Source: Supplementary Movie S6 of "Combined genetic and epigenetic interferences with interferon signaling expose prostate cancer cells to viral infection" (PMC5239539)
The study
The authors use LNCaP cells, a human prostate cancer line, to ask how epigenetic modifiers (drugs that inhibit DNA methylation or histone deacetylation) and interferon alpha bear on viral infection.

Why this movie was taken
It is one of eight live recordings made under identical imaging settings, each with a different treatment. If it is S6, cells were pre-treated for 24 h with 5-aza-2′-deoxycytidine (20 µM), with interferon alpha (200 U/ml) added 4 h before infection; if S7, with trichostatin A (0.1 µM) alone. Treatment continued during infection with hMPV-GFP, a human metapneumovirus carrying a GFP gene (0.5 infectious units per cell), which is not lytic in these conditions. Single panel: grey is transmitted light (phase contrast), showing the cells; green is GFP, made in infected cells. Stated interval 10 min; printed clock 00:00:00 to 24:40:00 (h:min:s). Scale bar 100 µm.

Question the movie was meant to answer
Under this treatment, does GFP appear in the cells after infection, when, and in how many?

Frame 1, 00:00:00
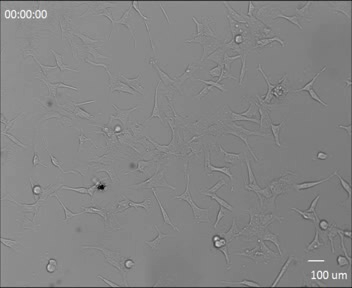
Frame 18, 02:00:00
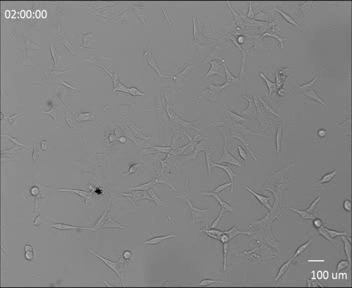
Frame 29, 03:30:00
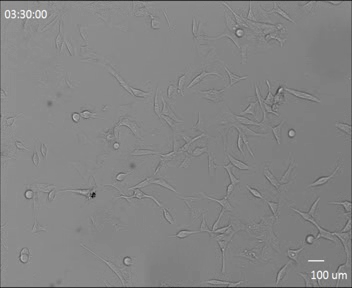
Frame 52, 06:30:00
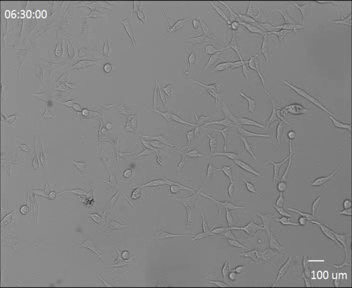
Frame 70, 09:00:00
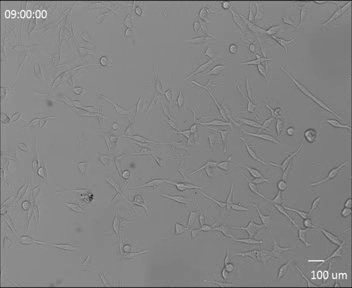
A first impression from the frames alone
Both infected cells with a timed onset arise from a patch of very flat, nearly stationary cells; one was granular from the start. Frames: in the close-ups, a flat cell with a cluster of granules or vacuoles sits at almost the same place from 00:00 until 13:00, and the first dark GFP patches form there at 13:20. The third positive cell is a low-contrast spread cell from the same patch. Spindle and round cells, which are most of the later population, never turn positive in view. Inference: permissiveness may follow a cell state (flat, large, slow, possibly senescent or less drug-responsive) rather than chance, or flat cells may simply collect more virus per cell. With two cells this is only a lead, and continuous identity of the granular cell should be confirmed.

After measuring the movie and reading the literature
Two virus-infected cells began as slow close neighbours
Both cells whose infection could be timed (2 of 2) came from one patch of spread, slow-moving cells and one was granular from the start, but tracked infected cells in three companion recordings were not measurably slower, larger or more granular beforehand, so the idea that cell state decides infection is untested here rather than shown.

The decisive tests, staining, bound virus per cell and a second 5AC+IFN recording, do not exist here, so whether cell state causes infection is untested. What can be seen is two cells.

LNCaP cells under 5-aza-2'-deoxycytidine and interferon (S6, matched to Fig. 6B) gave three green cells among about 101 detected bodies. One was at the edge. The other two (2 of 2 with a timed onset) arose in the same patch of spread cells. In one, granules can be followed from frame 1 to frame 101, and the first specks appear on them at about 13:10-13:20; an index ranks it among the most granular cells (91-97th percentile). The other, which began to mark at frame 135-138, was not granular. Both moved little in the preceding four hours, though not significantly so with n=2 (p 0.25, net), and over sixteen hours the granular cell was ordinary. Very flat is not confirmed: contrast was near the middle in frame 1 and both cells were compact by frame 50-60. A third flat cell may be hidden by the overlay.

In companions S5, S7 and S8, pre-positive cells moved like controls (n=36). With tracks checked both ways, contrast, area and granularity did not differ at 2 h (n=19) or 6 h (n=17) before onset (all p at least 0.31). These are small numbers out of 43 onsets, and do not reach virus entry. Some results lean the other way: 8 of 17 cells were in the top area quarter at 6 h, mostly a pattern of S7 and S8 and not S5, and 14 of 38 were in the lowest contrast quarter in a less strict test. A weak size effect is possible.

Coincidence of place is my leading reading at about 45%, lowered because only 1.7% of random pairs lie this close, a figure chosen after the fact. A shared dose or passage between neighbours comes next at 25%. hMPV can pass directly between cells, but 5.5 h is short against about 9 h to first GFP. Senescence is inference without a marker.

The paper plots only field totals and FACS, and its supplement adds nothing on shape. Size and context effects are known for HCV and dengue. What is new is two hMPV cells traced backward, which is a lead and no more.

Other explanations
1. Shared neighbourhood: same local virus dose, or passage from the first to the second. About 25%. For: 1.7% chance of such closeness; onsets about 5.5 h apart; direct hMPV spread is published. Against: 5.5 h is short against ~9 h from inoculation to first GFP, so shared dose fits better than passage; in companions only 1 of 289 onset pairs was within 24 px, but my detector suppresses onsets beside existing ones, so this count is not a fair test.
2. Larger cells collect more virus. About 17%. For: size is a leading covariate for HCV and dengue; 8 of 17 cells in the top area quarter at 6 h. Against: pooled median 48th percentile, p 0.40; at 2 h 6 of 19, p 0.42.
3. Senescent-like or drug-unresponsive state. About 5%. For: granules in 1 of 2 cells, low movement. Against: star cell not granular; companions' granularity 40th and 57th percentile, 3 of 19 and 6 of 17 in the top quarter; no marker.
4. Granules are debris or autofluorescence and the positives are therefore false. About 2%. A dark object at (101,186) from frame 1 never turned green. Against: both cells become brightly green.
5. Focus makes cells look flat. About 1% for the patch: S6 field contrast is steady (4.0 to 3.9%), unlike S7 and S8.
The remaining 5% is the novel case.

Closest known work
Nearest opened: PMC3259109, single-cell HCV and dengue screens, where cell size (nuclear proxy) and local context explain part of the infection signal; it cites Snijder et al. on population context and virus infection. Same: prior size and context bear on infection. Differs: other viruses, fixed cells, many cells. What is left as new here: only two hMPV-GFP cells followed backward in treated LNCaP.
PMC7399640 (opened): senescent THP-1 monocytes bind and replicate dengue virus more; other cell, virus and inducer.
PMC5040343 (opened): direct hMPV spread between cells; supports the neighbour rival, says nothing found on prior shape in the passages read.
PMC3182253 (opened): 5-aza-dC in LNCaP; no match for flattening or senescence words.
PMC11827841 and PMC8227762 (abstracts only): senescence raises KSHV infection; a senescence-like response is proposed to restrict BEFV.
PMC5239539: source, opened.

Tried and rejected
Contrast 2-3 frames before onset ranked positives far above controls (p<0.001) but the overlay had begun to darken those pixels; discarded. A check contrast (n=38) used tracks not checked both ways; a check repeats it with checked tracks and fewer cells. Forward-backward checking keeps 17-19 of 43 and may favour slow cells. The granularity index finds the known granular cell (91-97th percentile), so its null counts; the contrast index does not rank the two S6 cells as pale in frame 1, so its null is weak; the area index is a watershed share, not a traced outline, and ranks them 74th-75th in frame 1. Template tracks can lock onto static texture: hand-read sheets put the star cell at about (273,243) in frame 52. Entry-time shape (frame 1) was not tested in companions. Spindle and round shapes among positives were seen but not counted. Scale bar lengths differ between S1 and the rest for similar cell sizes, so distances are in pixels.

